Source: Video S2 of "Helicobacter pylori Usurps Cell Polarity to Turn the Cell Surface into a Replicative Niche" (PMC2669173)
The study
The authors use live-cell microscopy and cultured epithelial cells to follow individual Helicobacter pylori bacteria after they attach to the surface of host cells, and test what the injected bacterial protein CagA does in this interaction.

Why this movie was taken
It extends live imaging done on a dog kidney cell line (MDCK) to primary gastric epithelial cells isolated from three-day-old C57BL6/J mice (pit lineage). Wild-type bacteria were used, as far as the text indicates. In the live-imaging protocol, bacteria are left to adhere for 1 minute, unattached ones are washed off, and the cells are kept in nutrient-containing medium with controlled temperature and CO2. The related figure says the bacteria were attached near a cell junction at 0 h. Single panel, transmitted light (DIC), grey scale, with no fluorescent marker. Images were collected every 5 min over 12.5 h. No clock, label or scale bar is visible in the two frames checked.

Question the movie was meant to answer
What happens over time to individual bacteria after they attach to the surface of primary gastric cells?

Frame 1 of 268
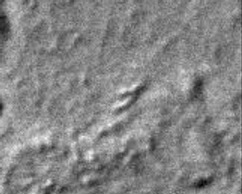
Primary mouse gastric epithelial cells of the pit lineage, the mucus-secreting type that lines the stomach surface, are hosting a founding handful of Helicobacter pylori. In the stomach, pit cells are joined by tight and adherens junctions that seal the sheet and keep the apical membrane distinct from the basolateral one. H. pylori normally swims through mucus using its flagella, and some bacteria bind the cell surface through adhesins. From there, the type IV secretion system can inject CagA, which in other epithelia disturbs junctions and polarity. Because unattached bacteria were washed away, the film can ask whether the cell surface is merely an anchorage or a place where a bacterium can survive, grow and divide, or whether it detaches or dies.

At the start, two short rods lie side by side, slightly offset, and are most likely the attached bacteria, standing out by their sharp refractive edges against the softer relief of the host cell. They could be two separate arrivals or recent sister cells; one frame cannot tell. They lie beside a faint ridge running along the same diagonal, probably the cell junction, though without a junction marker it could be a membrane fold. Neither CagA delivery nor bacterial viability can be read yet; this is the baseline for counting.

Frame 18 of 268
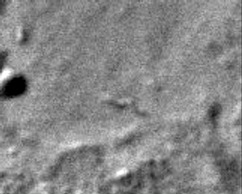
The two probable H. pylori stay on the pit cell surface but pivot against each other, so adhesion holds them in place without fixing their posture. They start side by side, are joined into one wavy outline by frame 9, stand nearly at right angles by frame 12, then open into a shallow, almost end-to-end angle. The count still looks like two, so I see no division, and their fainter edges may be only a focus change. Attachment at one pole, flagellar beating or movement of the membrane beneath could each cause the pivoting.

The host surface is also remodelling. The ridge beside the bacteria now lies farther from them, at the edge of the granular region, so either the bacteria or the border has shifted. Their early alignment with it was therefore temporary. Actin-driven movement of the cell edge is a likely cause, but nothing here ties it to CagA. The rounded, refractile bodies near the bacteria's cell are probably detached cell material or vesicles, and their identity is uncertain.

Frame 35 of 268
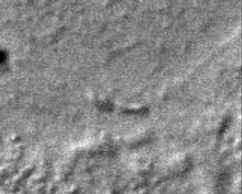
The two H. pylori stay together on the pit cell and keep changing posture, so attachment holds without locking either rod flat. By frame 21 the second rod stands almost at a right angle to the first. It lines up by frame 24, then angles toward the ridge, its far pole reaching the ridge's edge at frames 27 to 29, before swinging back to near end-to-end by frame 35. This back-and-forth looks more like a hinge or tether, probably adhesion at one pole driven by flagella or by membrane movement, than steady crawling to the border.

I count two, possibly three. The second rod looks longer and kinked at frames 27 to 29, but its regained compact outline argues for bending or tilt. From frames 30 to 33, however, a short extra segment stands between the two rods, then merges into the first rod, which becomes a broad blur by frame 35. A young daughter tilting out of focus and a single rod pitching up on one pole would both look like this, so division is possible but unproven. Strong edges returning on the second rod support focus, not lysis, as the cause of earlier fading.

The ridge persists with small shape changes, so the host surface shows no clear disruption.

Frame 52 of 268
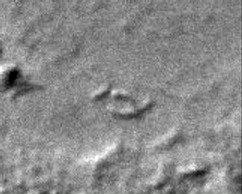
The two H. pylori founders appear to have become about four, so the pit cell surface is probably supporting growth as well as anchorage. The second rod lengthens and arches toward the ridge, then by frame 43 separate short segments flank a central pair. By frames 46 to 49 the group forms a linked chain around a small gap, and it now shows two short rods opposite a long curved outline that is best read as two cells end to end or one cell not yet split.

New segments appearing in contact with the originals favour division with daughters staying together over fresh arrivals, though no septum is resolved. My earlier reading of the longer second rod as only bending now looks too narrow; growth may have contributed.

The chain keeps rearranging, yet the microcolony stays put, with adhesion probably retaining its daughters. The ridge persists. The rounded refractile body that came in near the bacteria by frame 12, and had almost slipped out of the field by frame 33, is back from frame 37. It is smaller than before, and from about frame 42 its near side looks frayed, with a pointed extension by frame 52. It is probably cell debris or a rounded cell, perhaps with something attached, and it has no visible contact with the bacteria.

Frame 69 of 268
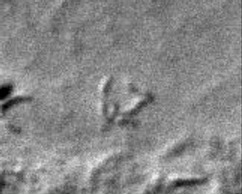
The H. pylori microcolony is still growing on the pit cell, probably by continued division with the daughters held beside their parents. The chain of about four blurs together by frame 58, becomes a closed ring with a projecting side segment at frames 61 to 63, then opens by frame 69 into a long, possibly paired outline, a small loop, a straight rod and short pieces. I estimate five to seven cells, but overlap and tilted rods make the count loose. Every segment touches or nearly touches the cluster, which favours local division over recruitment, although no septum is visible. The repeated opening and closing suggests flexible attachment, with flagellar motion or the host membrane probably moving the rods.

The refractile body nearby now bears slender, bacterium-sized arms that swing, and a short piece lies apart from it by frame 69. My "debris" label was probably incomplete: it may carry a second group of H. pylori.

The ridge persists, so growth has not visibly disrupted the host border.

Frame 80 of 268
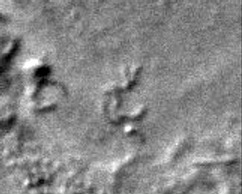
The H. pylori microcolony keeps expanding on the pit cell as a linked network, and part of it now separates briefly. The open V of rods closes into a polygon with a small side loop by frame 73, then opens into branched chains. By frame 73 a short piece lies clear of the main group, and by frames 75 to 76 it forms two angled segments reaching the ridge. By frame 80 a short segment again lies against the colony's underside, so this looks more like a loosely held daughter pair swinging than committed dispersal. I estimate seven to nine cells, probably from continued division. The bright spot there could be a rod tilted on end or a small vesicle.

The refractile body has moved closer to the colony while keeping its two bending arms and a short rod beneath. This persistence strengthens the idea that it carries H. pylori, and migration of its supporting cell could explain the approach. The ridge remains recognisable, with no visible breakdown of the host border.

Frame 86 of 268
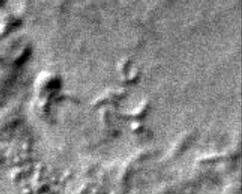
The H. pylori microcolony is loosening into subgroups while staying on the pit cell, so daughters are probably held by flexible contacts that can open. A V-shaped pair, joined to the rest through frame 81, stands clear of it from frame 82; it changes its angle but stays close by. The small side loop also opens, and by frame 86 one arm reaches out while another rod hangs down. Adhesion to the host probably keeps these pieces nearby, with flagella or membrane motion swinging them. I estimate eight to ten cells, not clearly more than before, so this is mainly rearrangement.

The bright spot persists as the rods turn around it, making a vesicle or rounded bacterium somewhat more likely than a briefly tilted rod.

The refractile body approaches, mostly after frame 84, and one of its arms now nearly meets the colony's outstretched arm. If both are bacterial, the groups could merge by host movement, which would confound later counts as a measure of division. The ridge remains.

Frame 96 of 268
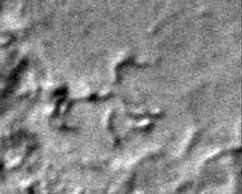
The two probable H. pylori groups on the pit cell now meet, apparently because their supports converge more than because either group swims across. The refractile body edges closer mainly after frame 93, and by frame 96 its arm runs into the colony's outstretched rod as one beaded line. Touching does not prove attachment, but from here the total mixes two groups and no longer measures division from the two founders.

The body's bright cap shrinks as forked, rod-like arms become clearer, which strengthens the bacterial reading of those arms; the core is still unidentified.

The separated pair spreads into two rods by frame 91, then forms a longer arch with a side arm, consistent with growth of a daughter group, though no septum is seen. The colony's bright spot now stretches into a short rod beside another, so a tilted bacterium fits better than my vesicle idea. I estimate nine to eleven cells, excluding the refractile group. The ridge persists.

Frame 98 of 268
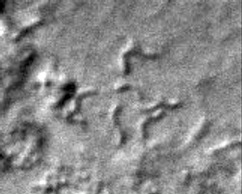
The contact between the two H. pylori groups does not hold: a gap opens by frame 97 and persists at frame 98, so the groups met without forming a lasting bond. I was too quick to call the totals mixed. The short rod left on the colony's side probably belongs to the colony, though the beaded line at frame 96 hid where one group ended.

Beside the refractile body, the arms now resolve into a zigzag of probably three linked rods, the best evidence yet that it carries a chain of bacteria. Within the colony, the lower of two parallel rods swings down into a bent outline pointing toward the host ridge, probably two cells hinged at their poles. The separated daughter group keeps its arch and side arm. I see no clear new cell, so this is rearrangement rather than proven division.

The ridge beneath the colony is much fainter at frame 98. With one frame, a focus change or flattening of the host surface is as likely as loss of the border.

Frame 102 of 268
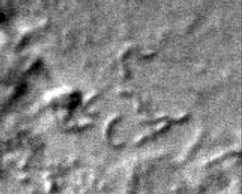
The H. pylori colony stays anchored on the pit cell while its rods fold and straighten at their pole-to-pole contacts. The bent chain that pointed toward the ridge swings straight by frame 99 and now lies as a long, probably two-cell line beside its partner. The chain nearer the refractile body breaks up visually at frame 99, then reads as a continuous C, which suggests two hinged cells changing tilt more than one cell dividing.

The colony's ridge-side rods and the ridge itself shift the same way, while the separated daughter group moves less. This suggests that the host membrane carries attached bacteria as its border moves, beyond any flagellar swinging. The gap in the daughter group's arch at frame 102 could be division or simply tilt.

The refractile body's zigzag reorganises into two separate arms, with no lasting contact. I still estimate nine to eleven cells. The border is again traceable beneath the colony from frame 99, so its fading was not lasting loss.

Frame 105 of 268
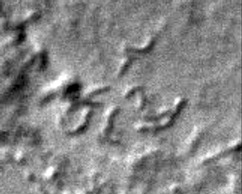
The H. pylori colony stays attached to the pit cell while its rods keep re-pairing at their poles, so the contacts between daughters seem weak and reversible. Beside the ridge, the outermost rod lines up with the lower chain at frame 102, with the upper one at frames 103 to 104, and with the lower again at frame 105. Three or more cells probably meet at that junction. The daughter group's gap closes into a bent line by frame 105, which favours tilt or hinging over the division I raised earlier.

The refractile body's upper arm nearly meets the colony at frame 104, then the colony's short pair folds into a hook and the gap reopens: another passing contact. Its arms now resolve as about four rods, the lowest curving round, which fits growth but could equally be rods coming into focus.

Farther off, a rod-sized hook sharpens at the edge of the granular region, either a host membrane fold or more bacteria. I still estimate nine to eleven cells in the colony and its daughter group, and the ridge persists.

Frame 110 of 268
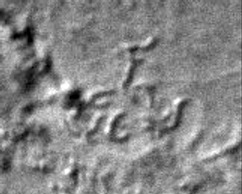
The separated H. pylori daughter group swings back into contact with the main colony, so its departure was not dispersal. Its lower arm reaches the colony at frames 106 to 107, where rods form an almost continuous line down to the colony's short L-shaped chain; the line opens by frame 109. By frame 110 the arm is set off from the outer pair by a gap, its tip beside the colony. Local adhesion with weak pole contacts explains this making and breaking better than swimming.

The refractile body's curved lower rod straightens, then lies as an S beside the colony with no clear link to the core by frame 110. If it stays, the two groups will be mixed after all. The L-shaped chain folds into a ring, then a C, probably hinged cells. I estimate ten to twelve cells, without a proven division.

A faint line crosses the smooth host surface at frame 110, perhaps a membrane fold or advancing edge. The ridge persists, weaker beneath the colony.

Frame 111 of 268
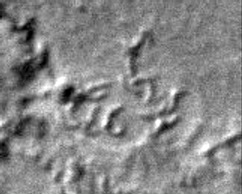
The H. pylori colony changes partners again without leaving the pit cell, further support for weak pole contacts between daughters held nearby by adhesion. The long curved chain beside the ridge opens: its outer rod now bends into the upper chain, while the lower rod lies separate and sharply outlined beneath it. This repeats the earlier switching, so the new gap is better read as a hinge opening than as division.

The daughter group folds the other way. Its gap closes as the arm and outer pair draw into one forked outline, with the arm's lower pole beside the colony's hooked pair. That argues against the gap at frame 110 marking a completed split.

The refractile body's two arms now fork from a knot partly distinct from the core, as expected if rods meet at their poles beside it. The body, granular region and ridge shift together, so this is not a new approach toward the colony. The S-shaped rod stays apart. I still estimate ten to twelve cells, and the ridge persists. The faint host line is no longer clear, weakening the advancing-edge idea.

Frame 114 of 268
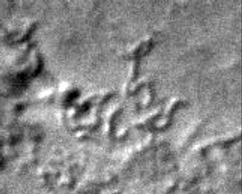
The H. pylori colony draws its loose rods back together on the pit cell, which fits daughters held close by adhesion and meeting through reversible pole contacts. The ridge-side rod that lay separate at frame 111 swings into the upper chain by frame 112. Together they make a nearly closed loop at frame 113 and an S-shaped line by frame 114, so its separation was a hinge opening.

The daughter group's arm straightens and by frames 113 to 114 reaches down alongside the colony's hooked pair. Its outer end now looks doubled, perhaps two rods side by side, but growth and tilt remain possible.

The S-shaped rod meets the refractile body's arm at frame 112, then folds back toward the core by frame 114, making mixing with the colony less likely than I suggested. However, another rod from those arms now lies close to the colony's C, so the boundary between groups is uncertain. I still estimate ten to twelve colony cells, with no proven division. The ridge persists.

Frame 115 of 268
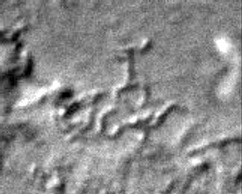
The H. pylori colony links up more extensively on the pit cell, as expected if adhered daughters keep meeting at their poles and letting go. The C-shaped chain now meets the lower rods, and the S beside the ridge straightens, leaving one long wavy line of probably four or more cells. A short piece hangs below this line toward the host border; it could be a rod or a host fold.

The daughter group's arm now meets the opening hooked pair. Its doubled outer end spreads into a T with a separate short rod, which supports my suggestion of two or more cells there. Earlier gaps closed again, so this is not proof of a fresh division, and I estimate ten to thirteen cells.

The S-shaped rod stays with the refractile body, straighter, so the groups still look distinct. A bright, blurred, bent object appears over the smooth host surface, probably drifting debris or an out-of-focus bacterium. The border is harder to trace beneath the colony but persists beyond it.

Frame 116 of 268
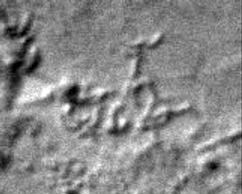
The H. pylori colony breaks its long chain within one frame while staying on the pit cell, again pointing to weak pole contacts between adhered daughters. The C-shaped chain separates from the ridge-side rods and curls into a J, its short end rod folded upward. The ridge-side rods close into a narrow loop with a projecting tip, probably two or three cells lying partly side by side. The hooked pair opens downward, and its longer arm now reaches that loop, so contacts have been exchanged rather than simply lost.

The daughter group keeps its T, but its arm now points past the hook toward the top of the J. The whole scene, host border included, shifts together, so this is not bacterial migration.

Beside the refractile body, two rods join into a bent line, while the S-shaped rod stays between the groups. The bent object over the smooth host surface has gone, so it was not stably attached. The short piece hanging below the colony is fainter but still in place, so it may be a rod tilting out of focus or a host fold; its fading alone cannot decide. I still estimate ten to thirteen cells, with no proven division.

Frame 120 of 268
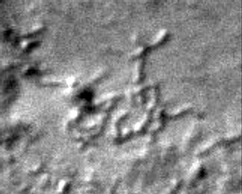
The H. pylori groups on the pit cell are now reaching into each other, probably because daughters lengthening the chains have filled the space between them, though convergence of the host surface could also contribute. A rod from the refractile body straightens at frame 119 until its pole lies beside the colony's hooked pair, and it is still there at frame 120. That weakens my view that the groups stay distinct, and whole-field counts should now be treated as mixed.

Within the colony, the J curls tighter at frame 118, then its foot swings out to meet the hook's lower arm, closing a ring of several rods by frame 120. The ridge-side loop becomes a bent junction with one rod jutting out. The daughter group's T tilts into a Y and its arm ends by the hook.

On the far side of the refractile body, the broad bright band that reached toward the granular edge narrows to a fine strand at frame 120, as if a fold of host membrane were pulling back, though this is only its appearance. Beneath the core, rods trace a partial ring at frames 118 to 119. A thin rod-like projection appears above the body at frame 120; growth, tilt or arrival could explain it. I still estimate ten to thirteen colony cells. The host border persists beyond the colony, indistinct beneath it.

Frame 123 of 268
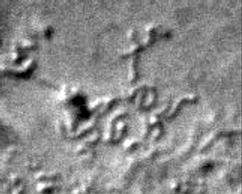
The H. pylori colony breaks its ring within one frame while keeping its rods on the pit cell, as expected of adhered daughters with weak pole contacts. At frame 121 the J pulls away from the ridge-side rods and curls into a tight loop. From frame 122 a short rod lies free between them, probably the J's former foot, so it need not be a new cell. The hooked pair rounds into a closed loop, and the jutting rod becomes a wavy chain of probably two cells.

The chain from the refractile body keeps its reach and by frame 123 nearly joins that loop, strengthening the case that the groups are mixing.

The daughter group gains an upturned end at frame 122 and a sideways tip at frame 123; growth is likely, but tilt could reveal an existing cell. I estimate twelve to fifteen colony cells, without a resolved septum.

The thin projection above the refractile body is gone by frame 121, arguing against growth. The fine strand still links that body to the dark edge, possibly as a host tether. That edge itself now resolves into narrow curved bands of about rod width, coiled by frame 123, so it may carry another chain of H. pylori, though host membrane folds could look the same.

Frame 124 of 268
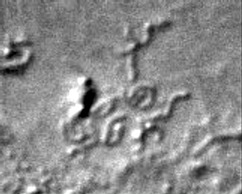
The refractile body shifts relative to the bacteria around it, which suggests its core is only loosely attached to the pit cell while the rods beside it hold on. Its core stretches into an upright, lobed shape and moves toward the colony by about half a rod length, while the host border drifts slightly the other way and the daughter group barely moves. Where its lower part lay, a ring of probable H. pylori shows clearly, with a bent rod beneath. A similar partial ring was visible under the core at frames 118 to 119, so these are existing cells coming back into view and should not be counted as new. The fine strand to the dark edge has almost gone as the two move apart, which fits a released tether, though a focus change could also hide it.

In the colony, the J closes into a narrow oval and the hooked pair into a rounder loop, while the chain reaching toward it folds into a small loop, so that bridge is weaker than I implied. The free short rod is replaced by bright spots beside the ridge-side arch, probably the same cell tilted. The daughter group's sideways tip swings outward. I still estimate twelve to fifteen colony cells.

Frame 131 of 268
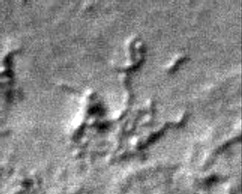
The H. pylori colony packs into a denser tangle on the pit cell, as expected if a growing set of adhered rods is crowding a limited patch, although converging host membrane could also press them together. The oval and rounder loop stay distinct through frame 127, then lose their outlines among overlapping rods from frame 129. The ridge-side arch straightens into a chain of probably three or more cells.

The daughter group's outer end curls into a hook at frame 125 and nearly closes by frame 131. Its arm lengthens at frame 130, bending into the tangle beside the refractile body's rods, probably by growth or by linking with a colony rod. The groups are now mixed, so I no longer trust separate counts.

A sharp rod lies alone beyond the daughter group at frame 131, absent at frame 130. Its sudden appearance favours arrival from the medium or nearby release over division in place. The refractile core shrinks and breaks into lobes, so it may be disintegrating or rolling aside from its rods. The host border persists.

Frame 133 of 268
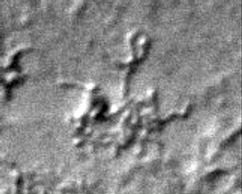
The mixed H. pylori community stays on the pit cell, while a single rod nearby fails to remain: the sharp rod beyond the daughter group is gone by frame 132. That brief visit fits a free bacterium, probably one shed from this or another colony, touching down and leaving, though it may never have adhered.

The daughter group keeps its curled head and short side arm. Its stalk loses its curved link to the rods beside the refractile body and by frame 133 runs straight to the tangle's edge, so linking with another rod now explains its earlier lengthening better than growth alone.

The refractile body spreads two prongs at frame 132, then again shows one main arm and a long bright edge. Such reversible changes suggest rods swinging around it, weakening my idea that the core is disintegrating. The ridge-side chain keeps its kinked outer end while its base merges into the tangle. Overlap prevents a reliable count, and the host border is indistinct beneath the colony but persists to the side.

Frame 133 is the last new image of the recording, so this dense, still-attached tangle is the end state: the colony has outgrown single-cell counting and has not dispersed.

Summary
*Helicobacter pylori* adheres to gastric pit cells, to which it binds preferentially in human gastric cultures (PMC9535007), and host-derived nutrients could support it there. The file plays the recording twice: frames 135-268 repeat frames 1-134 exactly, so frame 133 is the last new image and I have seen the whole experiment. Allowing for held frames there are 118 distinct images, which span 9.8 h at 5-min spacing or 12.5 h if the stated duration is right. Times below give both.

Two rods pivot in place at first (frames 1-35, to 2.5-3.2 h, with a possible third segment at frames 30-33), become about four by frames 46-52 (3.3-4.8 h), eight to ten by frame 86 (6.2-8.0 h), and perhaps twelve to fifteen by frame 123 (9.0-11.5 h). The first two doublings therefore take roughly 3-4 h each. New rods mostly appear touching older ones, so daughters probably stay nearby through adhesion. They form chains, loops and branches whose contacts open and close. A daughter group separates at frame 82 but stays local. A refractile body carrying probable bacteria, at the edge of view from frame 9, approaches and joins the tangle by frame 131 (9.6-12.3 h), ending reliable counting. The probable host border moves and becomes indistinct beneath the colony, but persists alongside it.

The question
The movie gives a good answer for growth. Attached bacteria appear to survive and multiply into a microcolony on the primary cell surface. The best evidence is the rise from two rods at frame 1 to about four by frames 46-52, then a branched network by frame 80, before the second group makes contact at frame 96. Frames 105-133 show continued crowding without dispersal, but by frame 131 the groups are mixed. The pace is close to the companion MDCK movie, where two founders give about seven tracked bacteria in 6.75 h. I never resolved a septum, so division is inferred from lengthening and local appearance; recruitment or focus changes could contribute. DIC cannot show viability or CagA injection, and there is no mutant here. In polarized epithelial cultures, mutants lacking CagA are defective in forming surface microcolonies (PMC3093365), but this movie does not test that.

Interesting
First, neighbouring rods swap partners repeatedly (frames 102-116) without the colony dispersing. Weak pole contacts plus host adhesion could let a colony spread flexibly. In the companion fluorescence movie, a small group with a ring-and-chain outline on MDCK cells fills in to a dense mass over 20.7 h. I am fairly sure of the rearrangement, not its cause; compare flagellar and adhesin mutants, with membrane-labelled bacteria.

Second, a daughter group stands apart from frame 82, touches the colony at frames 106-107, and keeps a reshaping outer end through frame 133. It may be an early satellite colony. Confidence is moderate, because tilt can mimic growth; track lineages with fluorescent bacteria in three dimensions.

Third, a refractile body with rod-like arms approaches the colony, and its core moves about half a rod length relative to its neighbours at frame 124. The dark edge behind it resolves into coiled, rod-wide bands by frame 123 and may hold a third bacterial group. Loose host material or a rounded cell might carry bacteria and merge colonies. I am fairly confident about the approach, but unsure of the core's identity or whether it moves the bacteria. Label host membrane, DNA and each bacterial group differently, and block host motility.

